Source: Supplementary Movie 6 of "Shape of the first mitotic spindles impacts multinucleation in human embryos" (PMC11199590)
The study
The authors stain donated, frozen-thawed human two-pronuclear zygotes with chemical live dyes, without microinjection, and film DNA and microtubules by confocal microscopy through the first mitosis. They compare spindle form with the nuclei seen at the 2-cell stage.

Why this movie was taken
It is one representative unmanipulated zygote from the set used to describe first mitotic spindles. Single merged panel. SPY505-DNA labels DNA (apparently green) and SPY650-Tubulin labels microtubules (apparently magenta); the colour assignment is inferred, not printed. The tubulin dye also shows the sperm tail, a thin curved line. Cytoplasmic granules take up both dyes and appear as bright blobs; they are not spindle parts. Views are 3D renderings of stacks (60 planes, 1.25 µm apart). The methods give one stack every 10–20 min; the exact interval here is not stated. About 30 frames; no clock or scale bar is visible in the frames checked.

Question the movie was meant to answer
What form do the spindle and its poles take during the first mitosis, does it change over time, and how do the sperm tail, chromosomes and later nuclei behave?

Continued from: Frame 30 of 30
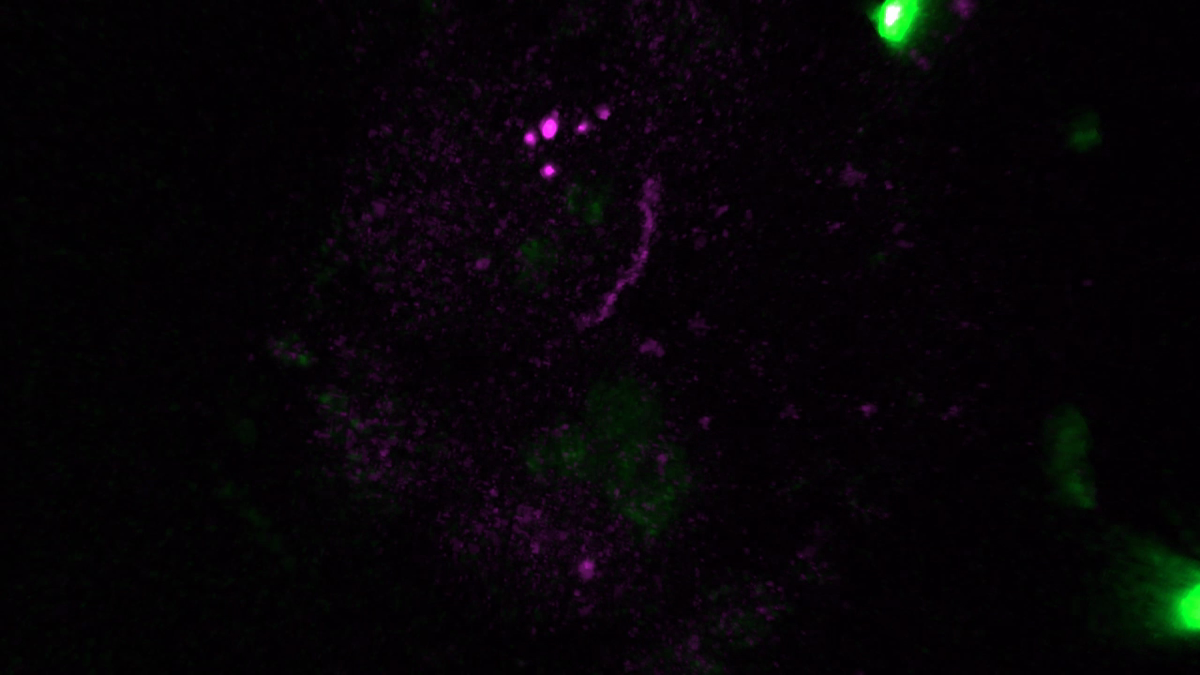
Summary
This human zygote gathered two probable parental chromosome groups, aligned them and shared them between two daughters. The frame interval is unstated, so I give frames rather than minutes.

In frames 1–4, microtubules accumulated between the groups, most densely where the sperm tail met them. By frame 6, the chromosomes lay at the equator of a short, bipolar spindle. The spindle stayed in metaphase through frame 16, about eleven frames, while alignment improved unevenly. Over frames 13–16 it widened by about 40% without lengthening, ending slightly wider than long.

Anaphase was visible at frame 17. By frame 18 the chromosome sets had reached the former blunt ends of the spindle, with tubulin filling the space between them. At frame 19 both sets had split into clumps, and at frame 20 one set formed several rounded bodies, probably as envelopes closed around those groups.

The zygote narrowed beside the sets by frame 19 and indented deeply by 21, although complete cytokinesis wasn't shown. A tubulin patch, probably the central spindle remnant, lay near the nuclei until it loosened at frame 29. By frame 30, both nuclear regions probably held more than one nuclear body.

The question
The movie answers this partly. Spindle form is clear: a bipolar, squat barrel with broad, unfocused ends and no visible asters (frames 6–16), unlike the tapered poles of other zygotes in this study. It does change: length over width fell from about 1.2–1.4 to about 0.9 before anaphase. A taper at the tail-side end came and went (9–13), so lasting focusing wasn't seen; turning views limit judgement of smaller changes. The sperm tail stayed at one pole into anaphase (6–18), then separated from the DNA (19–20). A later filament is probably the tail, but its daughter is uncertain because the embryo shifted abruptly between frames 21 and 22.

Chromosomes formed one plate, then two broad sets (17–18) that broke into groups (19). Multiple nuclei probably followed in both daughters (20–21, 25–30), but faint, overlapping signal prevents exact counts. One zygote cannot prove that blunt poles caused them.

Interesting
1. A spindle that spreads to the edges of its plate. Outer chromosomes overhung the microtubules (frames 6–15), until late widening nearly closed the gap (16). Peripheral chromosomes trailed in anaphase (17–18), and the sets broke into clumps (19) before nuclei formed. Poor focusing might scatter chromosomes into separate nuclei. The widening is fairly certain, though a turn of an uneven spindle could add to it; the link is speculative. Tracking labelled kinetochores from plate edge to nucleus would test it.

2. Early asymmetry that evens out. Tubulin was densest at the tail end (3–4), but the halves were similar by frame 6. Sperm centrioles may speed early assembly, with chromosome-driven nucleation later balancing it; in bovine zygotes, centrosomes have little effect on spindle structure (PMC8563290). Confidence is moderate for the pattern and low for the mechanism. Centriole and γ-tubulin staining at timed stages, with microtubule regrowth after cooling, could separate these sources.

3. A stray DNA fragment. A small piece lay apart from the main chromosomes in frames 1–2 and again, perhaps a different one, in 3–4. None was distinguishable by frame 6, and an arm reached toward its former place in frame 5. It might be a late-captured chromosome, a fragment or non-chromosomal DNA. Its separation is fairly certain, its identity and fate unknown. Faster imaging with centromere labelling, then single-blastomere sequencing, could test this.

